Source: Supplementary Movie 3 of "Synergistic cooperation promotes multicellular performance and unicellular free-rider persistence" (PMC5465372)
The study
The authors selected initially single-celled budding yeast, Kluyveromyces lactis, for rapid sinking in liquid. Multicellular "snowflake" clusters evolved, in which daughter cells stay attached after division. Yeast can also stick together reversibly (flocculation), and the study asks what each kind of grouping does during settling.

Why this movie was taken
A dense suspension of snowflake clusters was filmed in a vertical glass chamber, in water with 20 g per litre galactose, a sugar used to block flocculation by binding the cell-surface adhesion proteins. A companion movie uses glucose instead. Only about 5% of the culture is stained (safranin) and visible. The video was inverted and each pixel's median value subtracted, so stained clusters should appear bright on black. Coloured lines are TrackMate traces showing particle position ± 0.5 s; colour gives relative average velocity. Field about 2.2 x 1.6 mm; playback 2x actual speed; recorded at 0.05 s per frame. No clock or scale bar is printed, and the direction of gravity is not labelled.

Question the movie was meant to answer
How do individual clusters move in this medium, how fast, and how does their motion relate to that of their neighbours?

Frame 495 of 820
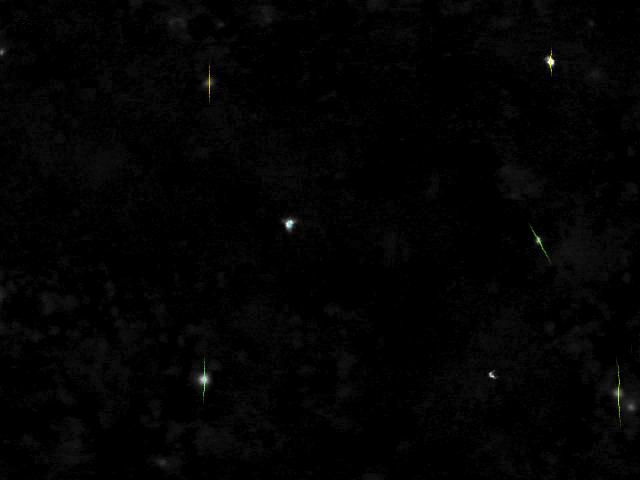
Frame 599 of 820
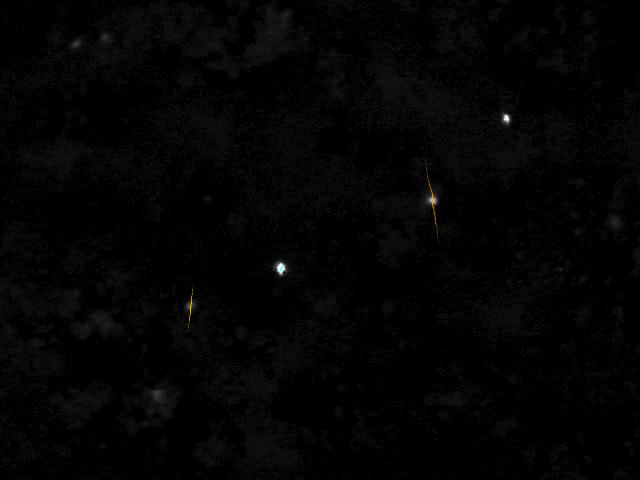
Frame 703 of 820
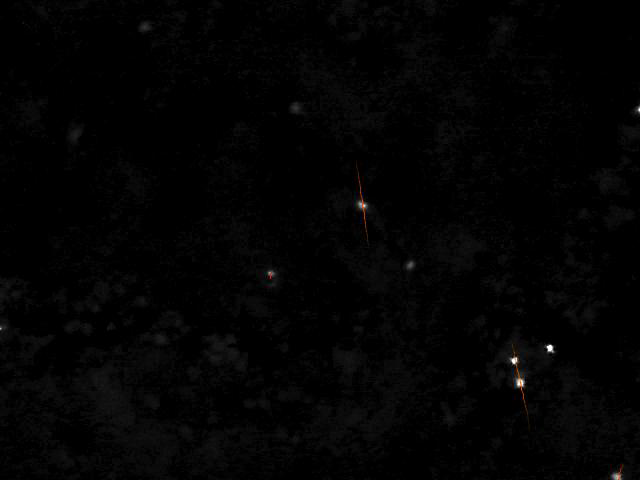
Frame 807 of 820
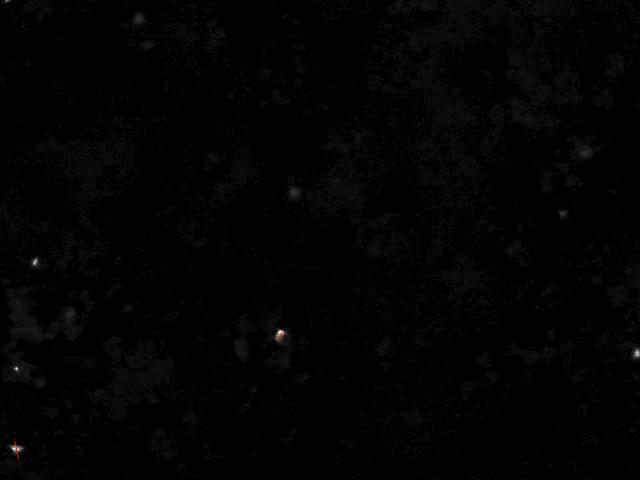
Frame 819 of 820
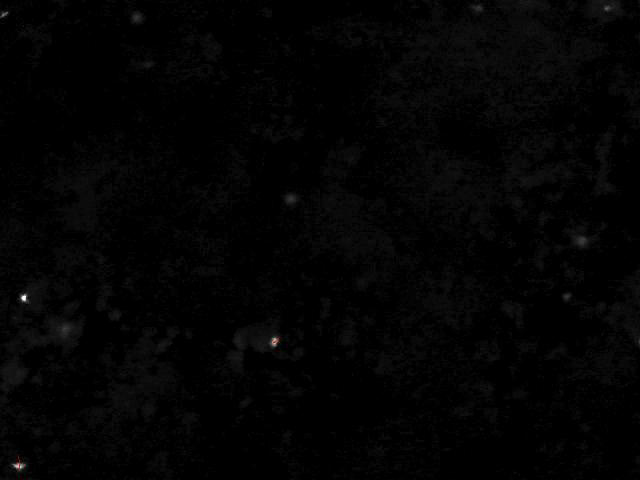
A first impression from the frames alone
Three clusters fall and turn like one body despite galactose. Seen: three stained clusters fall about 1.1 mm at roughly 0.32 mm/s. Their triangle turns by about 25 to 30 degrees while the longer sides stay nearly constant, and faint haze between them falls with them. Known: galactose should block lectin-type adhesion, and sheared flow normally stretches a loose group as it turns it. Inference: residual flocs, entangled branches or unstained bridging clusters may persist in this control medium. If so, part of what counts as individual settling is group settling.

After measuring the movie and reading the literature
Leftover yeast clump despite the anti-clumping sugar
In one event in one film, made in water with the sugar meant to stop yeast clusters sticking together, three marked clusters and the unmarked material around them fell and turned for about four seconds as one nearly rigid clump about a quarter of a millimetre across.

Snowflake clusters of K. lactis settle faster when they flocculate, and galactose is used here to block the lectins that hold flocs together. The claim is that, even so, three stained clusters fall as one body. It rests on 1 event in 1 galactose movie. How often it happens, and what bonds the clusters, could not be tested.

The event is real. The three can be followed for 4-5 s while they fall about 1.4 mm at 0.30-0.32 mm/s. The two longer sides stay at 38.3 +/- 0.8 and 45.9 +/- 1.4 px while turning 23.5 and 29 degrees. A planar rigid turn misfits by 1.36 px, near the 1.20 px noise floor; vertical shear misfits by 4.0 px.

The strongest test is the unstained haze. With stained spots masked, its fine texture matches itself 32-48 frames later best when rotated by the angle taken from the stained spots: 0.52 and 0.48, against 0.29 and 0.10 unrotated. The peak survives wider masks and is absent under the same masks at other times. The longest side, about 158 um, far exceeds the 33.3 um snowflake limit in Methods, so this is not one snowflake.

Several measurements count against a perfectly rigid body. The short side shrinks by a fifth, and strain equals rotation by frame 710. Only 4 of 7 short pair-windows pass my rigid-and-turning cut. Over 16 frames the haze peak is broad, and without the fine-texture filter one decoy came close, 0.51 against 0.56. Decoys were moved only at the triplet's speed. Neighbours in the stream fall as fast, so speed shows nothing. "Nearly rigid, tilting or slightly deforming" is the most that is supported.

The other movies give only context. Turning pairs of near-constant spacing make up 25% of 4552 pair-windows in K. lactis in YPD and 3% of 31 in S. cerevisiae. But glucose gives 20% of 45, no more than this movie's 19% of 36, and 0 of 4 by a stricter count; fast motion made tracking weak there.

The paper partly anticipates this. It calls the medium "less flocculent", says visible clusters need not touch to share a floc, and Fig. 5d still shows a positive neighbour effect in galactose. Reviewers asked how loss of flocculation was verified. No text or figure opened shows an intact floc in galactose.

Verdict: a real, nearly rigid residual floc, most simply from incomplete blocking of adhesion. It shows that the galactose control was not floc-free in this movie, and does not challenge the paper's comparison.

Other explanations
1. Separate clusters carried by one locally turning stream (about 10%). For: neighbours at x 364-425 and 326-379 fall as fast (0.30, 0.32 mm/s), so a common stream exists and speed is no evidence of grouping; late strain equals rotation. Against: early strain is small (0.014 against rotation 0.18/s); the haze match is sharp inside and at most 0.11 in the ring outside. Limit: decoys and ring were tested only at the triplet's own speed and rotation, so neighbouring fluid turning at another rate was not excluded.
2. Image or mask artefact (about 3%). Against: wide masks, sham times.
3. One large or fractured snowflake (about 2%). Against: size.
Bonded causes, not separable here: residual lectin bonds; flocs left from pelleting and a 2-3 s vortex (Methods); interlocked branches. The last is disfavoured by inference: in S. cerevisiae, agitation without growth did not suffice to entangle separate clusters.

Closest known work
Nearest: PMC5465372 (source, opened). Same movie and strains; reports multi-snowflake flocs and a remaining neighbour effect in galactose. Left as new: one tracked floc in galactose, with unstained material shown turning with the stained clusters.
PMC13630254 (opened by passages): K. lactis snowflakes flocculate and carry unicells, depending on density; no galactose or rigid-body tracking in the passages returned.
PMC11524534 (opened by passages): separate S. cerevisiae snowflakes entangle through growth, agitation alone was not enough; other species, not settling.
PMC10611430, PMC9889388: search abstracts only; floc versus snowflake life cycles, sediment floc reshaping.

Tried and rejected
- Vertical shear as the cause of turning: rejected (4.0 against 1.36 px).
- Speed as evidence of grouping: rejected.
- Constant pair spacing alone as a test: weak. Another pair (frames 339-407) had spread 0.052 while turning 54 deg; passing in shear could do that (inference).
- 3D rigid fit: implausible template (R-L 83 px), not used.
- Mask-edge artefact: rejected.
- Glucose as positive control by pair rigidity: did not show an excess; weak tracking, so not informative either way.
- Frequency in galactose: too few close pairs (23-24).

